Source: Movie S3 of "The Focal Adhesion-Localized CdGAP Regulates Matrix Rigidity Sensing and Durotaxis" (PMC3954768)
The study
The authors use siRNA to deplete cdGAP, a focal adhesion protein that inactivates the small GTPases Rac1 and Cdc42, in human U2OS osteosarcoma cells. They compare cell shape and movement on soft (about 1 kPa) and hard (about 1 MPa) PDMS, a silicone gel, coated with fibronectin.

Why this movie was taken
It is one of four random-migration movies (control or cdGAP siRNA, soft or hard PDMS). Here the cells were treated with cdGAP siRNA (2), one of two independent siRNAs, and plated on soft PDMS. Single panel, phase contrast, no fluorescent marker. Cells were plated for four hours before imaging in serum-containing medium at 37°C with a 10X objective. One image every 10 min; the methods give 16 h of imaging, but this file has 71 frames, about 11.7 h if none were dropped. No clock or scale bar is seen in the two frames checked.

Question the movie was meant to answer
What shapes do cdGAP-depleted cells take on a soft substrate, and how, if at all, do their shape and position change over time?

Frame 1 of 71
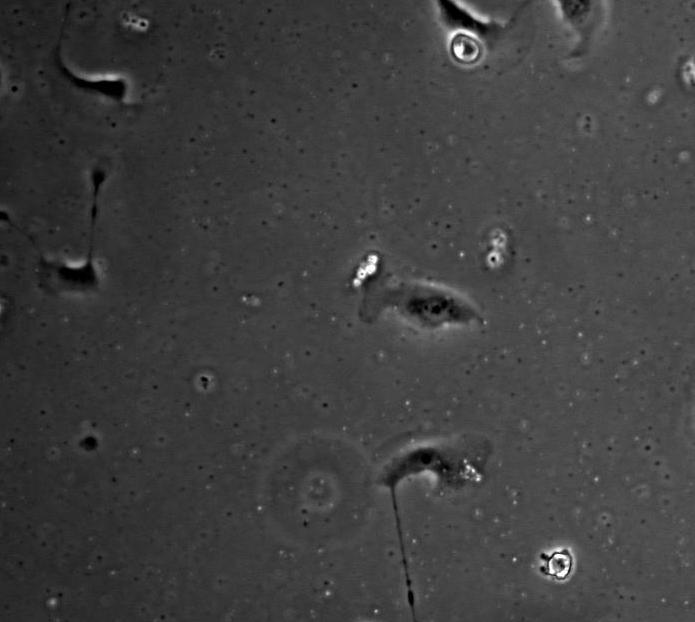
These U2OS cells move by coupling protrusion to adhesion. Integrins grip fibronectin and cluster into focal adhesions, Rac1 and Cdc42 drive actin polymerization that pushes the leading edge forward, and myosin II pulls on the adhesions and retracts the rear. cdGAP sits at adhesions and switches Rac1 and Cdc42 off, so its depletion should leave these GTPases more active, though phase contrast shows neither their activity nor the knockdown. In many adherent cell types, a gel near 1 kPa resists pulling weakly, so adhesions stay small and spreading is limited. The movie asks what shape and movement result when this brake is removed on soft ground.

About four hours after plating, the sparse cells have attached and several are already strongly polarized. The lower cell spreads a thin, broad lamella along its convex side and trails a beaded process longer than its body. A cell to its upper left holds two thin processes with swollen ends or beads, and another tapers into a long curved tail. The central cell is flatter, with nucleoli visible in its nucleus. These processes are probably tails whose tips remain anchored while the body moved away, but they could be active extensions; one frame cannot decide. The isolated bright, knobbly cell is poorly spread and may be dying.

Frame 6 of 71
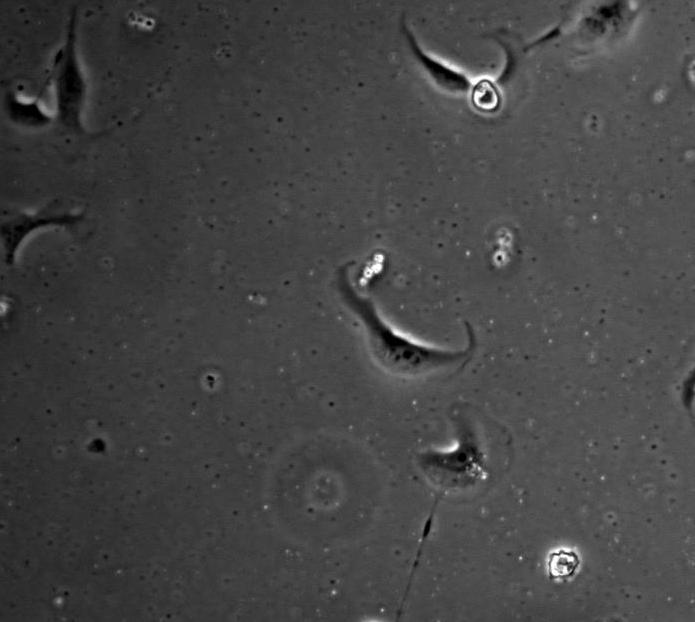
The cells keep rebuilding their polarity, losing one front and raising another within 50 minutes. The central cell draws in its right end, becomes a compact triangle by about 20 minutes, then shifts body and nucleus downward and respreads as a long crescent, with a thin convex margin opposite a sharply concave, phase-bright edge. Probably actin assembly drives the convex margin while myosin II tightens the concave side between two adherent tips. The lower cell similarly shifts its lamella from its upper side to its right.

The long processes now look more like retracting tails. The lower cell's bead moves toward the body in the later part of the interval, perhaps as cytoplasm drains back, while the strand swings as the body shifts. Its far end is out of view, so the anchor remains unproven. The left cell's thin link fades, then a broad new arm reaches the swollen tip. Near the top, a spindle-shaped cell moves down with a rounded cell beside it, probably attached.

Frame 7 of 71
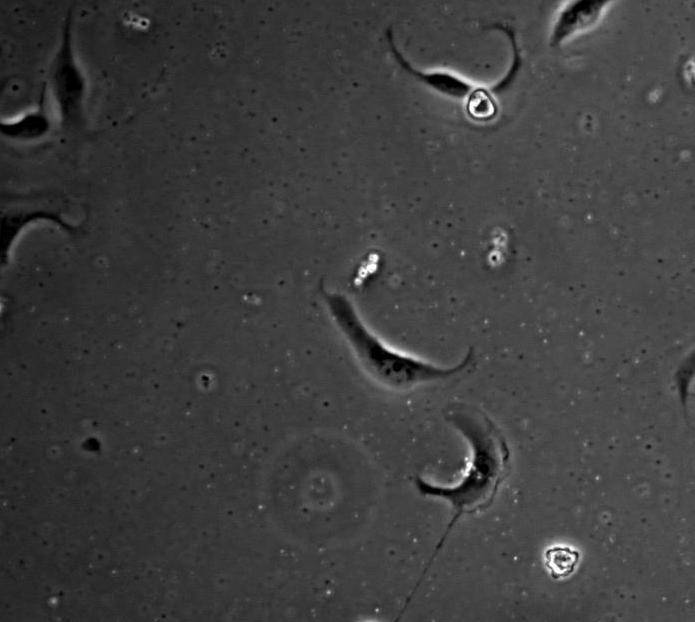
The lower cell commits to one direction within 10 minutes, turning from a partly spread shape into a crescent that moves away from its concave side. Its nucleus moves toward the broad convex front, while the phase-bright granules beside it hardly move relative to nearby debris and end up at the rear edge. The uneven, folded front margin looks like ruffling, which probably reflects Rac-driven actin assembly exceeding adhesion. The tail's base is carried along and its strand stays straight, as expected under tension. The bead has nearly flattened without clearly reaching the body, so my earlier drainage idea is weaker; stretching could have thinned it.

The central cell also moves convex margin first, so its crescent is a travelling shape. Its horns do not pull in: they swing open and the two tips end farther apart, probably because both ends still adhere while the body advances. The cell at the upper right has withdrawn its long process and become compact and brighter-edged, suggesting adhesion release followed by contraction. The rounded cell now sits between two curved arms, whose ownership is unclear.

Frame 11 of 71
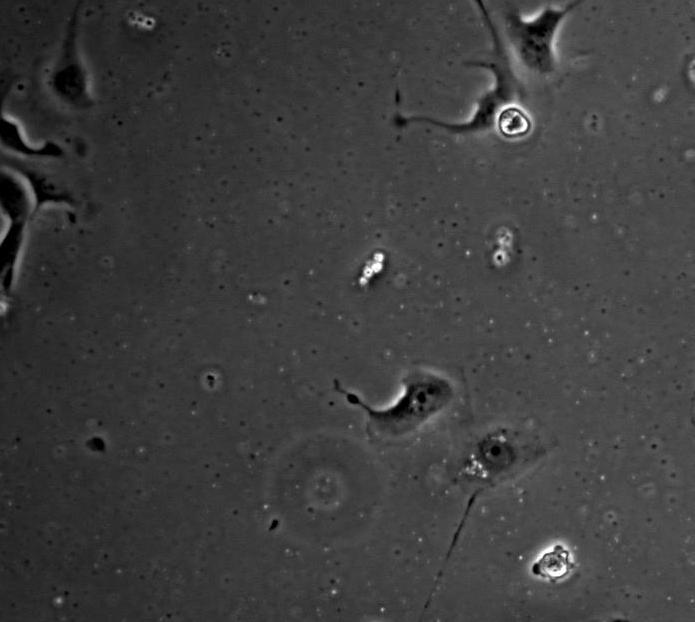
The central cell makes a tail in view, the best evidence so far that these processes form by retraction. As its body moves away, its upper-left arm narrows to a neck behind a swollen, nearly stationary tip by 20 minutes. The tip then moves bodyward over the next 10 minutes, probably as adhesions give way to myosin II tension, while the opposite horn is replaced by a broad front near the nucleus.

The lower cell loses its crescent within about 20 minutes and flattens, its nucleus moving little overall; "commits to one direction" was therefore too strong. Its tail persists while the base swings forward on a curved arm and then back beneath the body, so the front reorganizes without the tail releasing.

The compact upper-right cell respreads with several points and concave edges. The rounded cell travels with its neighbour, supporting attachment, without visibly dividing. The knobbly cell's changing protrusions suggest blebbing, consistent with dying.

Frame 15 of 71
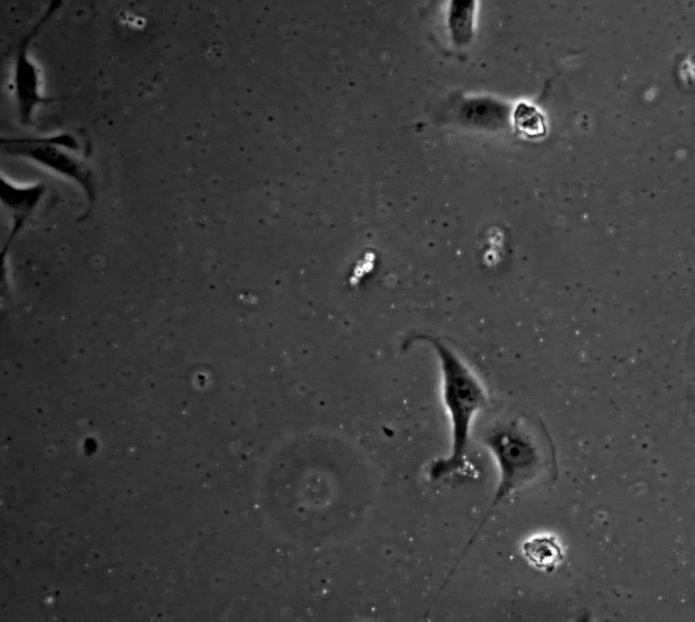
The central cell turns its retracted rear into a new axis within 40 minutes. Its old tail is drawn in by 10 minutes and the cell becomes a crescent by 20. Its two ends then lengthen while the middle narrows into a spindle with a hooked upper end and a lower foot. Probably both ends advance as myosin II tightens the sides.

The lower cell stays spread until that foot reaches its flank, then in the last 10 minutes pulls back into a crescent with its convex front facing away. This fits contact-induced retraction, but it has made crescents without a neighbour. Its tail persists. Most of the bright granules stay behind, so they probably lay outside the cell or were shed.

The upper cell's thin link to its swollen tip fades as the tip moves inward; the cell then broadens toward it, so retraction can reverse. The rounded neighbour turns knobbly without dividing, making death likelier than mitosis.

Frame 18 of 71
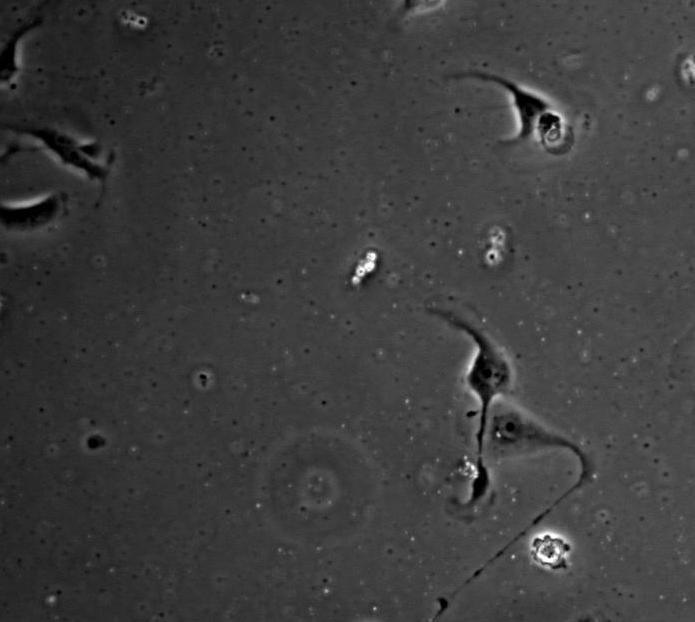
The lower cell reverses its polarity within 30 minutes. It first contracts into a thick curved band, then its nucleus-containing end spreads toward the central cell while its former front narrows into a bent arm. That arm leads to the tail, where beads and a swelling, perhaps its tip, are now in view. A strand under tension should straighten, so adhesions probably hold the bend. The cell advances up to its neighbour's neck without recoiling, which weakens my contact-induced retraction idea.

The central cell is stretched between two ends. Its nucleus shifts upward while the lower foot, with a thin fan at its margin, moves the other way, drawing the neck into a beaded strand. Processes can therefore also form between opposing protrusions, not only behind a retreating body.

The upper cell contracts into a crescent with one long arm. Its rounded companion loses its bright halo and gains a thin skirt, either its own respreading or the crescent's lamella beneath it, so death is less certain.

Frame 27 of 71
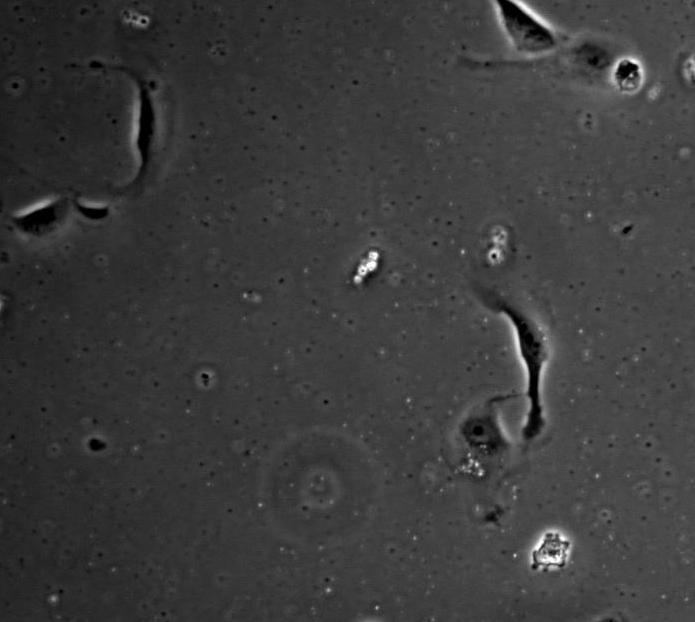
The lower cell finally shortens its long tail. Within 10 minutes its bent arm straightens, probably as the adhesions holding the bend give way. The cell body moves beneath its neighbour, and the strand thins to a faint beaded link. The tail's swelling is not its tip, as I had suggested: a strand runs beyond it out of view. Over the last 50 minutes the swelling creeps steadily toward the cell while that strand stays straight. The strand then vanishes within the final 10 minutes, fitting release or rupture of the distant anchor, but the swelling does not speed up, so it shows no clear recoil.

The central cell resolves its two-ended stretch by withdrawing the lower foot within about 50 minutes. It spreads, contracts into a crescent moving away from its concave side, then lengthens into a spindle with a new lower foot. Opposing ends thus alternate with a single front.

At the upper left another cell bends into a crescent by about 40 minutes and starts to glide convex side first. The upper cell draws in an arm passing its rounded companion, then flattens. The companion loses its skirt and regains its halo, so lasting respreading is less likely.

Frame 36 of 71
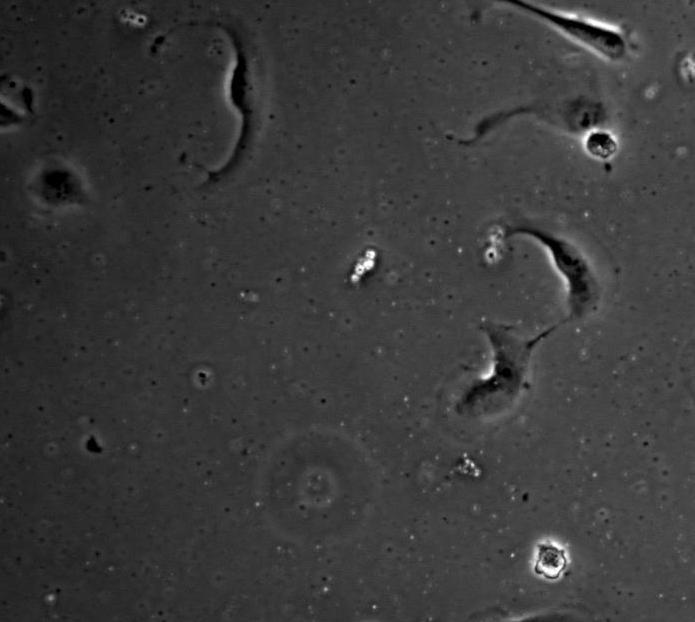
The upper-left cell now shows that a crescent can be a stable migrating shape. For 90 minutes it glides convex side first, covering about two-thirds of its own tip-to-tip span, probably with Rac-driven protrusion along that broad margin while myosin II keeps the rear concave. Its horns trail, and the upper one drags a swollen tip on a thin link, so rear adhesions yield without breaking.

The lower cell is less stable. It puts out a broad horn near the vanished remnant of its old tail by 20 minutes, and it arches strongly by 40. By 60 it flattens and pushes small protrusions into its own concavity; by 80 that side carries a fan-like lamella and the horn is withdrawn. By the end the old convex side holds a phase-bright notch instead, so the concave rear has become the front. The other horn's swollen tip shortens toward the body within 10 minutes, leaving a bead beside the cell.

The central cell moves off as a crescent, drawing its foot into a beaded strand still touching the lower cell, probably through cell–cell adhesion. The rounded companion again moves with its flat neighbour, supporting attachment.

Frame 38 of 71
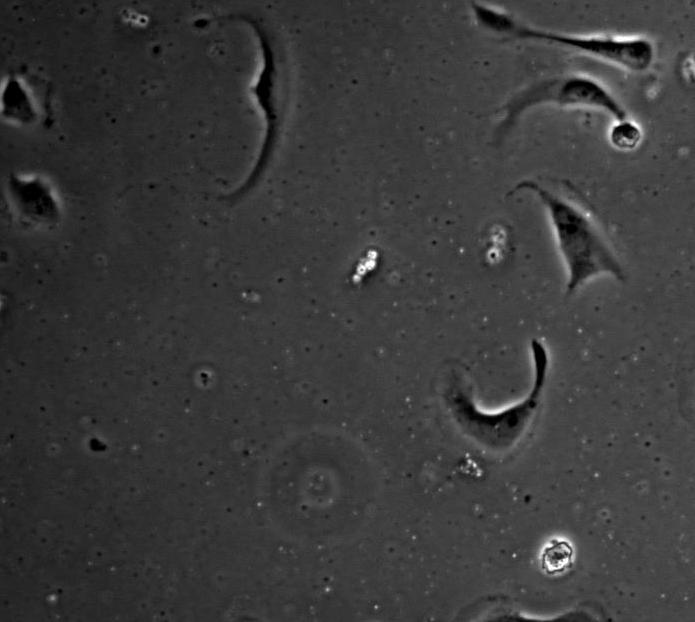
The lower cell consolidates its reversed polarity and breaks contact with its neighbour. Within 10 minutes the lamella that grew out of its former concavity becomes a broad convex front, while the old front side is drawn into a smooth, phase-bright concave rear, probably by myosin II contraction; this switch of front has therefore held. The new front then advances away from the central cell. One horn loses its curled end and straightens, leaving its tip where the connecting strand had joined. That tip barely recoils as the strand disappears between the last two frames, probably because adhesions to the gel still hold it. The central cell's foot does draw back, fitting failure of a cell–cell link under opposing pull. The central cell's crescent opens into a broad, pointed shape with concave sides.

The upper-left crescent keeps gliding convex side first, dragging its swollen tip, so its polarity remains stable. The flat upper cell contracts into an arch and carries the rounded companion at its horn tip, strengthening the case for attachment.

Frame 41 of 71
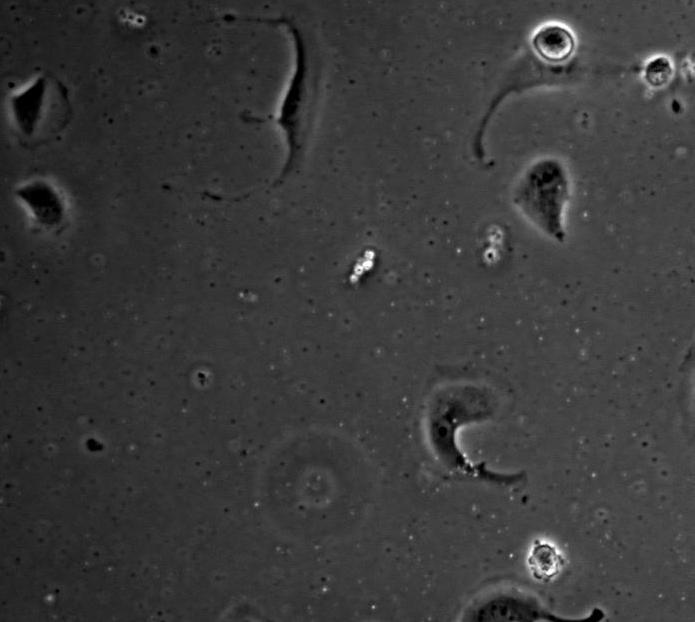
The spindle-shaped cell at the upper right abandons its polarity and rounds up. It thickens over 20 minutes, drawing in its ends, then within the last 10 becomes a smooth, bright sphere. Probably it is entering mitosis, with adhesion disassembly and cortical myosin driving rounding, but no chromosomes or division are clear yet and simple detachment is possible. Its smooth outline differs from the knobbly, still-blebbing cell.

The flat upper cell moves beneath it, stretching a long arm behind and carrying the companion along on a thinning link.

The lower cell's straight horn is gone within 10 minutes, so adhesions held its tip only briefly. The cell then rebuilds a crescent on a new axis, spreading a lamella at one end and an arm at the other; granules once left behind now lie along its concave edge.

The central cell moves away from its old neighbour and draws in its tail by the end. The upper-left crescent keeps advancing, but its lower horn thins into beads and a spur trails from mid-rear, suggesting patchy adhesion release.

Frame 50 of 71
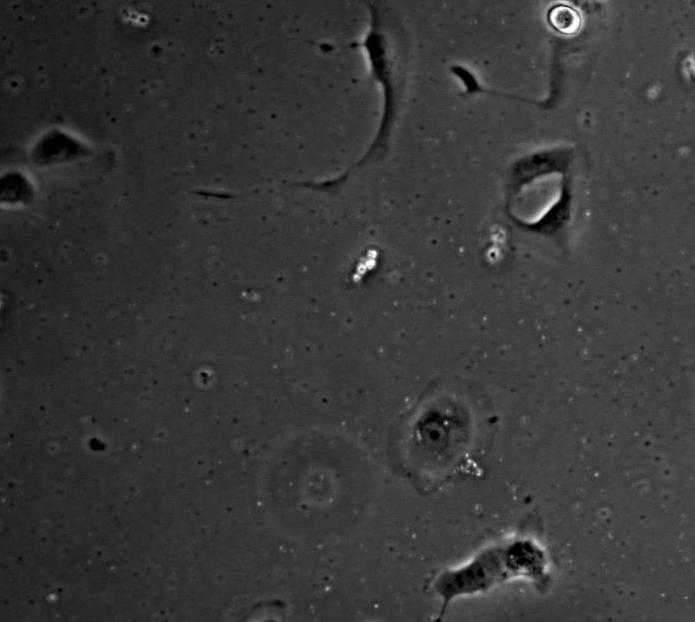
The central cell divides, showing that cells treated with cdGAP siRNA can round up, divide and respread on soft gel. Within 10 minutes it has abandoned its pointed shape and become a smooth sphere. It holds a dark central mass, probably condensed chromosomes, until by 40 it has cleaved into two blebbing daughters. They flatten by 60, then spread outward while their facing edges become concave around a bright-edged gap, with their ends still touching. Probably new fronts form away from the division site, quickly rebuilding the crescent.

The upper-right cell stays round for the whole interval at about the same diameter. It briefly looks two-lobed beside the rounded companion, then stands alone again unchanged in size, so overlap is likelier than division.

The lower cell draws in its arms and becomes a thin disc around a central nucleus, so a crescent can also give way to unpolarized spreading. The granules stay behind, so they lay outside it.

The upper-left crescent keeps gliding, its tails still trailing. The knobbly cell darkens where a neighbour reaches it; respreading or overlap is possible.

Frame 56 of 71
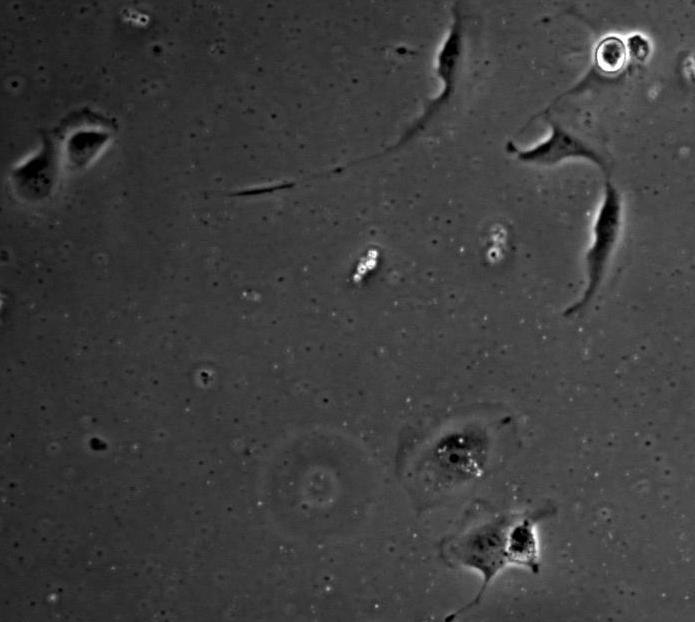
Both daughters inherit the crescent way of moving, but only one keeps its polarity. Their facing ends part on one side by 20 minutes, opening the ring, and until about 40 minutes each advances convex side first with a phase-bright rear. By 50 minutes the upper daughter flattens into its own concavity while a small concave edge appears on its opposite side; this deepens by 60, probably because myosin II contraction is now strongest at its former front. The reversal comes as a neighbour's thin arm reaches that side, so contact might contribute. A thin link, either cell–cell adhesion or a remnant of division, still joins the sisters.

The upper-left crescent keeps advancing but straightens, dragging a longer tail whose tip slips forward. The lower cell stays spread for the full hour, sliding back over the granules.

A second, knobbly sphere comes into view beside the smooth one, probably the companion. The smooth sphere has now stayed round for 2.5 hours without dividing, whereas the central cell cleaved about 30 minutes after rounding. Ordinary mitosis is therefore unlikely; arrest or lost adhesion is possible.

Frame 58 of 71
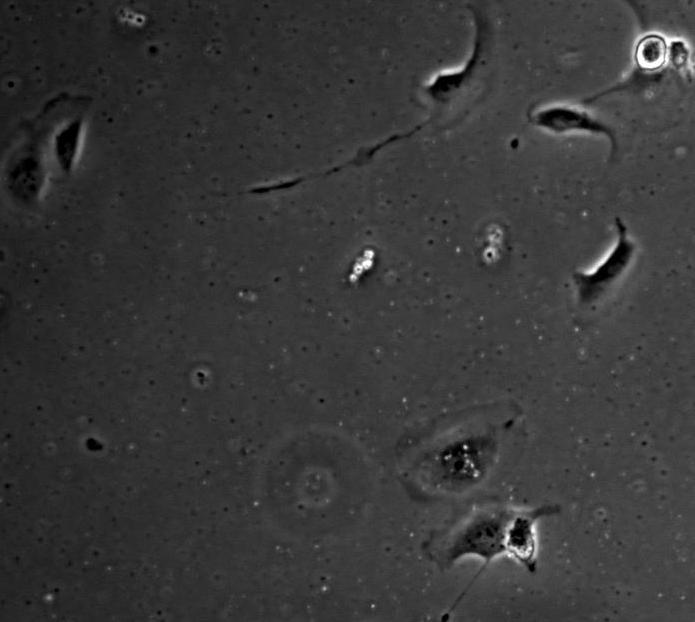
The sisters finish separating, and both turn tension into movement. Their link is gone within 10 minutes. The lower daughter then draws in its trailing horn and shortens into a compact crescent with a broader lower end, advancing away from its phase-bright concave rear. The upper daughter abandons the new concavity on its upper side, gathers into a triangle, and by 20 minutes is a thick crescent moving the other way with one curved horn, so its reversal was brief. Reaching the neighbour's arm does not repel it. A swollen tip stays behind, first on a thin strand and then alone, so adhesions to the gel probably outlasted the process; whether the daughter or the neighbour shed it is unclear.

The long-tailed crescent bends sharply and spreads a thin lamella on its convex side. Its tail thickens in places while the tip slips forward, again fitting partial adhesion release. Both spheres travel with the flat cell beneath them, suggesting they are carried. The lower spread cell barely changes.

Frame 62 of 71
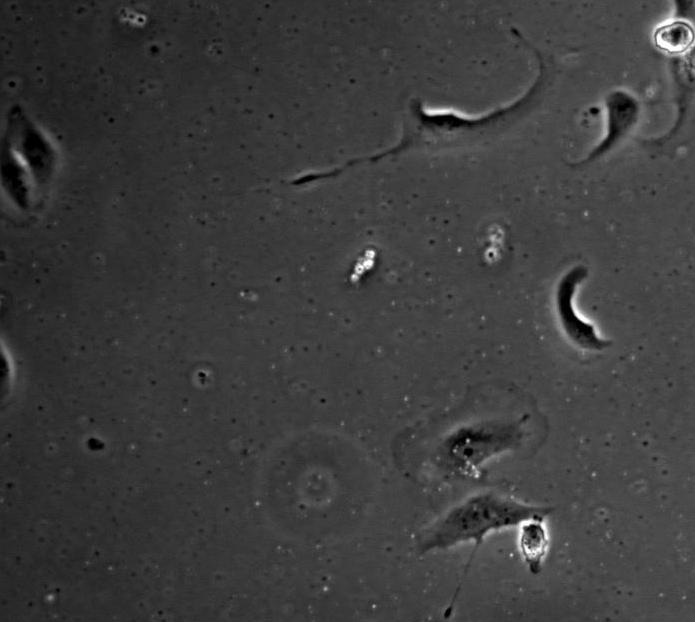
The lower daughter steers by turning its whole crescent, without losing polarity. Over 40 minutes the phase-bright concave rear swings around the cell. At 20 minutes one end swells into a rounded front while the concavity shrinks toward the other; this end then narrows into a horn and the convex edge faces a new way. Probably actin-driven protrusion shifts along the margin and myosin II contraction reorganizes opposite it.

The upper daughter instead reverses again. Its leading end turns ragged at the shed tip by 10 minutes, then becomes a concave rear with one trailing horn. The tip is carried along behind it, so my idea that gel adhesions held it firmly was wrong, or that hold was brief. The neighbour's arm shortens as the daughter advances toward it.

The long-tailed crescent stretches between two horns, both tips slipping inward as its convex side advances. The lower spread cell keeps a thin lamella but begins to indent, showing that polarity can return after prolonged spreading.

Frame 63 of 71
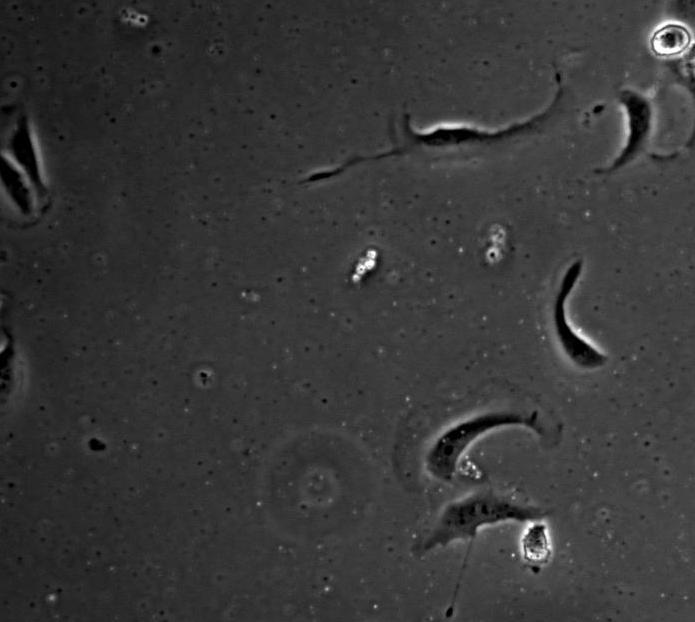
The lower spread cell repolarizes abruptly, contracting within 10 minutes from a flat disc into a strongly arched crescent. The slight indentation seen before becomes a smooth, phase-bright concave rear, while a faint lamella still borders the convex side. The shape probably arises as myosin II shortens one margin between two adherent ends while Rac-driven protrusion holds the other. Granules remain in the concavity, again outside the cell.

The lower daughter stretches rather than travels: both ends extend, its middle narrows, and the C shape opens, with the lower end broadest. Its two ends probably compete as fronts, so its polarity may be less secure than I suggested.

The upper daughter becomes a fuller crescent, moving convex side first toward its neighbour's arm. The shed tip lags well behind its rear, so any pull on it has weakened.

The long-tailed crescent's longer horn shortens sharply as the body advances, whereas the other tail slips only a little. Adhesions at its two ends thus release unevenly.

